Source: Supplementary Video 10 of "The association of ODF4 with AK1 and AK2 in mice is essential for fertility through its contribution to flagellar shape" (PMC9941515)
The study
The authors delete the Odf4 gene in mice and examine sperm shape, movement, energy metabolism and male fertility. ODF4 is found at the outer dense fibers, which run along the flagellum around the microtubular axoneme. The midpiece is the part of the flagellum nearer the head; the principal piece lies beyond it.

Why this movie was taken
It is the last step of a demembranation assay. Odf4-/- sperm first swam in TYH medium, then were put in 0.1% Triton X-100, which disrupts plasma and mitochondrial membranes but leaves the axoneme and cytoskeletal supports. They were then moved to a reactivation solution containing 3 mM ATP, about 120 min after incubation began. This movie shows Odf4-/- sperm at that step. The image is greyscale light microscopy; no fluorescent marker is described. Single panel. No clock or scale bar is visible; frame interval is not known. The paper gives head length as about 7 µm.

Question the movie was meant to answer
What are the shape and movement of Odf4-/- sperm flagella when the membranes have been removed and ATP is supplied from outside?

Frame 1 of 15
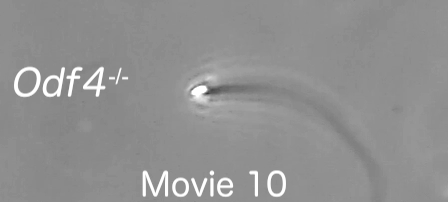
This is a single mouse sperm lacking ODF4, reduced to its motor and skeleton. In the intact cell, dynein arms on the axoneme's doublet microtubules hydrolyse ATP and slide neighbouring doublets; structural links and regulated dynein activity turn that sliding into travelling bends. The outer dense fibers stiffen the flagellum and carry force along it. Around them lie the mitochondrial sheath in the midpiece and the fibrous sheath in the principal piece, where glycolysis supplies much of the ATP. Triton has disrupted the membranes, so ATP now comes from the bath. The test is whether the mutant axoneme can still bend when fuel is supplied, and whether any abnormal flagellar shape depended on the membranes. In other mouse mutants, hairpin flagella can open after demembranation.

At this moment the flagellum leaves the compact, bright head almost straight, then curves to one side in one broad arc and runs out of view. The visible length shows no hairpin, so the midpiece is not folded back against the principal piece, although the distal end cannot be judged. The arc could be an active bend or a passive curve, and the soft outline could be motion or defocus; later frames must show whether the axoneme is beating.

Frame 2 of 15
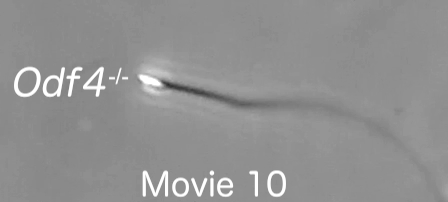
The flagellum is now almost certainly bending under its own power, so the axoneme lacking ODF4 can use bath ATP. The single arc has given way to an S-shape: the segment next to the head is nearly straight, a bend of opposite sense lies beyond it, and the original sense of curvature persists farther out. A passive curve would not be expected to gain a reverse bend like this, which suggests that dyneins on opposite sides of the axoneme are driving sliding in different regions. The head has advanced roughly two head lengths and swung its axis while background specks stayed put, which rules out stage drift and fits propulsion, though flow may contribute.

The reverse bend is rather angular and lies about three head lengths behind the neck, roughly where the mouse midpiece usually meets the principal piece. It could be an ordinary beat bend or a weak spot left by losing ODF4; whether it travels or stays put will tell. The visible flagellum remains open, without a hairpin.

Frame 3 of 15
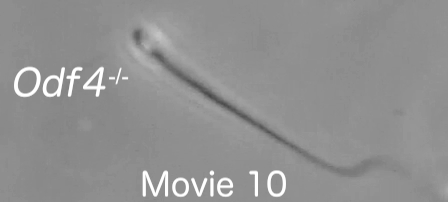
The axoneme still bends without ODF4, and the bend has probably moved toward the tip. The angular bend that lay about three head lengths behind the neck is gone: that stretch now runs nearly straight, and a bend of the same sense, followed by the opposite curve, sits roughly eight head lengths out, well into the principal piece. This fits dynein-driven sliding switching on progressively farther along the flagellum, though with an unknown frame interval it could be a later beat. Straightening also argues against a permanently kinked midpiece–principal piece junction, but a flexible hinge there remains possible.

The head has moved mainly sideways, by about one and a half head lengths, as the proximal flagellum swung to a steeper angle, so this is more yaw than forward progress. The head also looks broader and less bright, suggesting that the cell rolled or tilted, although defocus could contribute. The visible flagellum still has no hairpin; its far end fades out of focus.

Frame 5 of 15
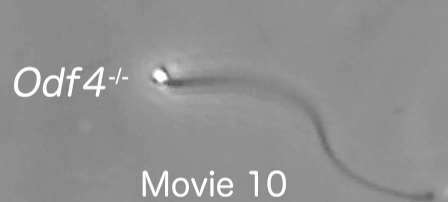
The axoneme lacking ODF4 has launched a new bend, so the beat reverses rather than stalling on one side. The midpiece swings by roughly 35 degrees, and a reverse bend starts gently in the proximal principal piece, then deepens to about 70 degrees and becomes sharpest farther from the head. That supports dynein-driven sliding that alternates between opposing doublets and spreads tipward. The bend of the first sense beyond it broadens but stays centred about eight head lengths out, so its own travel is not clear here. The earlier small distal reverse curve has gone, probably having run off the end.

The proximal flagellum smears within the exposure while the distal part stays crisper, so the proximal part is probably moving fastest, though defocus could contribute. No sharp angle shows at the midpiece–principal piece junction, but a small one could be lost in the smear. The head swings sideways and slips slightly back, and is compact and bright again, probably having rolled edge-on.

The flagellum can now be followed to what is probably its tip, with no hairpin along it. The dark terminal spot travels with the end of the flagellum; it could be a tip turned along the optical axis or attached material.

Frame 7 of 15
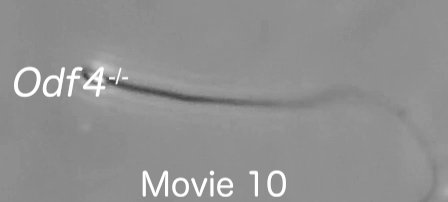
The axoneme lacking ODF4 now turns its beat into clear forward progress. The head first swings sideways as the principal-piece bend opens into one broad arc, then moves forward about two head lengths while a background speck stays put. As this bend moves from about seven to about eleven head lengths out, toward the distal flagellum, an opposite, much shallower curve, about 25 degrees in all, spreads through the stretch left behind it. Both fit alternating dynein-driven sliding that spreads tipward, with drag on the moving bends providing thrust; flow could add to the displacement.

The bends are unequal: the proximal one is shallow and the distal one curls into a deep hook. In normal sperm the outer dense fibers thin toward the tip, so greater distal flexibility probably contributes, without implying a mutant defect. The hook looks like a beat bend, not a fixed hairpin, because the same region was nearly straight or oppositely curved before.

The traceable flagellum is now longer than before, so the dark terminal spot was probably not the true tip, although foreshortening could also explain this.

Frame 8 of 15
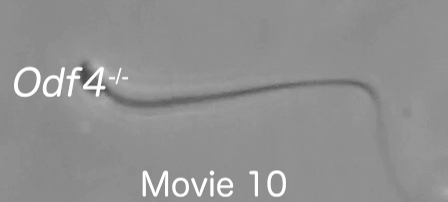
The axoneme lacking ODF4 has built the new proximal bend into a strong one. The shallow curve behind the neck has deepened to roughly 40–50 degrees, smoothly and mostly within the midpiece, so the midpiece can bend as well as swing. Beyond it, a long stretch of principal piece is nearly straight and leads into an opposite bend, as expected if dynein-driven sliding reverses direction along the flagellum.

The broad distal hook is now a compact turn of nearly 90 degrees, with a straighter segment past it. This turn has not clearly moved tipward, so continuous travel is not shown here; the bend could have tightened in place or belong to a later beat. The distal principal piece has also come into focus, suggesting roll or an out-of-plane beat that could exaggerate its sharpness.

The head tilts more steeply with little net advance. The small speck that the distal flagellum had crossed is left behind as the flagellum swings away, so it is loose debris. It is not the earlier dark terminal spot, which had travelled with the end of the flagellum, so that spot may still have been flagellum seen along the optical axis.

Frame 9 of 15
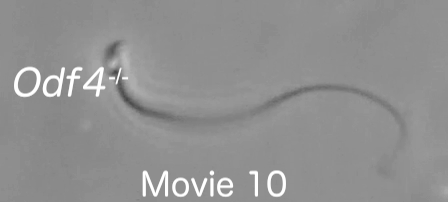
The axoneme lacking ODF4 keeps strengthening the bend behind its head. Through the midpiece and into the proximal principal piece, total turning has roughly doubled to about 100 degrees, so doublet sliding there has probably accumulated in the same direction as before. The bend also reaches farther toward the tip, and the point where curvature reverses has shifted distally. This supports tipward travel better than the last pair did. The outer dense fibers are usually thickest proximally, yet this region makes a smooth curve, with no collapse or hinge at the junction.

The compact distal turn opens into a broad arc whose far end sweeps back toward the head side, then fades through motion or defocus. It is still not a fixed hairpin, since its shape changes again.

The head rotates by roughly 40 degrees and shifts less than one head length, not forward, so this phase yields yaw. Its hooked profile is now visible, and the proximal bend is probably toward the hook side.

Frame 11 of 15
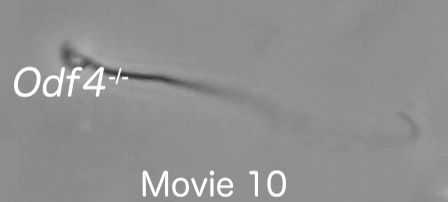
The axoneme lacking ODF4 releases its strong proximal bend and reverses curvature farther out, as a beat driven by alternating dynein activity should. The midpiece first begins to unbend, then swings by roughly 50 degrees into near-alignment with the principal piece, leaving a slight curve behind the neck and a shallow opposite bend starting beyond it. Curvature of the old proximal sense now lies in the distal principal piece, where the far end curls into a hook opposite in sense to the arc it replaced. This fits that bend having run tipward, though the unknown frame interval and the blurred middle stretch, from fast or out-of-plane movement, leave its path incomplete.

A slight angle, roughly 10 degrees, appears two to three head lengths behind the neck as the bend is released, probably at the midpiece–principal piece junction. It persists while the midpiece swings, so a locally more flexible junction is possible.

The distal flagellum has now bent deeply in both directions, which argues further against a fixed hairpin or a one-sided stall.

The head moves forward about one and a half head lengths, mostly late in this interval. Part of that is probably the flagellum straightening, because its far end also extends slightly backward, so it is not all net propulsion.

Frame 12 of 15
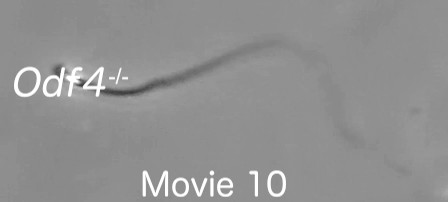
The axoneme lacking ODF4 now carries three alternating bends at once, the form expected when dynein-driven sliding reverses from region to region along the flagellum. The slight curve behind the neck has deepened to about 50 degrees, mostly within the midpiece. The shallow opposite bend has grown to roughly 100 degrees and now peaks about eight head lengths from the head, farther out than where it began. That supports bends growing as they spread tipward, though the frame interval is unknown.

The curve is not perfectly smooth across the probable midpiece–principal piece junction: a small counter-angle, roughly 10–15 degrees, stays between two and three head lengths behind the neck. Because it keeps its place while the bends around it change, it is more likely a local mechanical step than a travelling bend.

The distal hook has opened into a weaker curve of the same sense before the flagellum fades from focus. Its bend has probably relaxed or run off the tip, so it was not a fixed hairpin.

The head shifts mainly sideways, less than one head length. This phase gives little net progress.

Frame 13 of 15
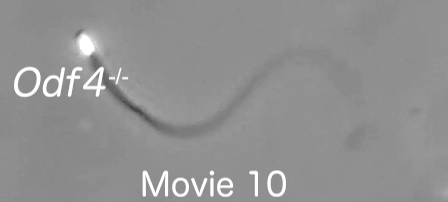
The axoneme lacking ODF4 passes its bends along the flagellum, giving one of the clearest signs yet of a tipward wave. The bend that sat about two head lengths behind the neck now peaks about four head lengths out, in the proximal principal piece, and its total turning has grown to roughly 100 degrees. The opposite bend beyond it has also shifted outward, by about two head lengths. Two bends moving together in order fits dynein-driven sliding that spreads distally, fuelled by bath ATP. The midpiece is left only slightly curved, so it has largely unbent; a slight angle, roughly 10 degrees, still marks its probable junction with the principal piece.

The head swings sideways by more than one head length, rotates roughly 30 degrees and slips slightly backward, while a background speck stays put. This is mostly yaw, probably the reaction to the growing bend. The head is also compact and very bright now, suggesting roll or tilt. The distal end fades from focus; the dark patch near it may be an out-of-focus stretch of flagellum, so tip shape remains unresolved.

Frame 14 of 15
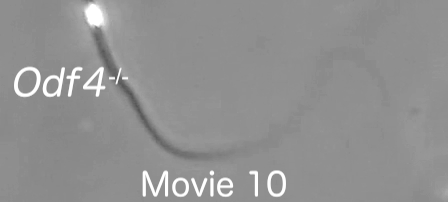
The axoneme lacking ODF4 keeps sending the same two bends tipward. The principal-piece bend moves from about four to about six head lengths behind the head, while the opposite bend beyond it advances roughly three, close to the distal end, and tightens. If these bends are correctly matched, the wave spreads faster distally, perhaps because the outer dense fibers taper there; fading of this stretch makes that distance approximate. The midpiece has begun a fresh curve of its own, about 30 degrees.

The head moves about one head length, partly along its own axis, and rotates about 15–20 degrees. The bend behind it shifts the opposite way, so much of this is probably beat recoil.

The faint distal flagellum shows an open arc, not a hairpin. The dark patch has gone, as expected if it was out-of-focus flagellum. The slight angle, roughly 10–15 degrees, stays about two and a half head lengths behind the head, where the flagellum narrows. It probably marks the midpiece–principal piece junction; a stiffness step or mild weakness could produce it, though the flagellum does not fold there.

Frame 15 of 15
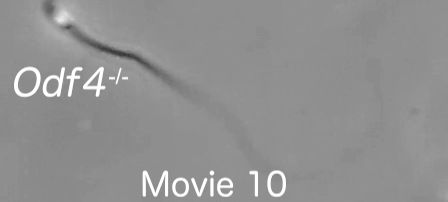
The axoneme lacking ODF4 starts the next reversal while its earlier bends run tipward. A new bend of opposite sense spreads through the proximal principal piece, deepest about six to seven head lengths out. The old principal-piece bend now appears as a broad arc roughly eleven or twelve head lengths out, and the bend beyond it has probably run off the end. That arc is faint and defocused, so its position is approximate, but it is open, without a hairpin.

The midpiece swings by about 40 degrees and curves slightly. The head moves a little over one head length, sideways to where it pointed but along the cell's overall path, so this swing coincides with forward progress; its changed contrast suggests roll.

The small angle at the probable midpiece–principal piece junction sharpens to roughly 20 degrees without moving along the flagellum, and it now bends the same way as the new reversal. A locally flexible junction is therefore plausible, although active bending adds to the angle and normal structure may also step in stiffness there. In this cell, bath ATP supports repeated, alternating bending with an open flagellum.

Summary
This mouse sperm lacks ODF4 and, after Triton treatment, probably works largely as a motor on a skeleton. Dyneins use bath ATP to slide axonemal doublets, structural links turn sliding into bends, and outer dense fibers resist and transmit the force. Only frame numbers give time, so beat frequency and speed are unknown.

The flagellum begins as one arc (frame 1), gains a reverse bend (frame 2) and launches a new bend by frame 5. A strong bend then builds behind the head, reaching about 100 degrees in frame 9, before releasing and reversing by frame 11. Three alternating bends coexist in frame 12. Two bends shift tipward together in frames 12–14, and another reversal begins in frame 15. The head advances in steps of one to two head lengths (frames 2, 7, 11 and 15) separated by yaw, and ends about six head lengths from its start. One background speck stays still and another moves only slightly, the opposite way, so propulsion probably explains most of the advance.

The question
After membrane removal, with ATP supplied, this Odf4-/- flagellum is open, beats actively and carries the cell forward. No hairpin appears where the flagellum can be traced, and deep distal hooks change shape or reverse (frames 7–11), so they are beat bends. Tipward-moving bends are clearest in frames 12–14.

The companion movies give the context. Intact Odf4-/- sperm (Movie 6) are folded into hairpins about three head lengths behind the head. After Triton without ATP (Movie 8) two mutant flagella are immotile and no longer folded back, but keep sharp angles of about 95 and 50 degrees there, whereas wild-type flagella (Movie 7) curve gently. Membrane removal therefore probably opens the hairpin, only partly in those two cells, and ATP restarts the beat. These are different cells, so no single cell is followed through the sequence. Two reactivated wild-type sperm (Movie 9) also pass alternating bends, but too few cells and unknown timing leave open whether the mutant beat is fully normal.

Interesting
First, a slight angle of roughly 10–20 degrees stays two to three head lengths behind the head in frames 10–15; the bend in frame 2 lay there too. It matches the site of the hairpin in Movie 6 and the sharp angle in Movie 8, and no comparable persistent angle shows in the two wild-type cells of Movie 9, though these are imaged more coarsely. Losing ODF4 might leave the junction or annulus region weak even after swelling is relieved. In Slc22a14-null mouse sperm, Triton also straightens the flagella only partly, and the annulus is disorganised (PMC5095606). Confidence is moderate for a local weak point and low for its cause. Curvature tracking at equal magnification, micropipette bending and electron microscopy of the annulus would test it.

Second, head contrast and flagellar focus change repeatedly (frames 3, 5, 9, 13, 15), suggesting roll or a non-planar beat that persists without an intact plasma membrane. I am moderately confident of out-of-plane motion, less so of full rotation. High-speed three-dimensional imaging would decide.

Third, the strongest proximal bend, about 100 degrees in frame 9, is probably toward the head's hook side. Strong proximal bends in both reactivated wild-type sperm of Movie 9 also appear to be hook-side, so this is probably a feature of the reactivated state rather than of losing ODF4. In intact tethered mouse sperm the mean midpiece curvature is instead to the anti-hook side (PMC8159377), so the reactivation solution could favour one set of dyneins. Confidence is low, from few beats. Reactivating both genotypes at controlled calcium and scoring bend direction over many beats would test it.

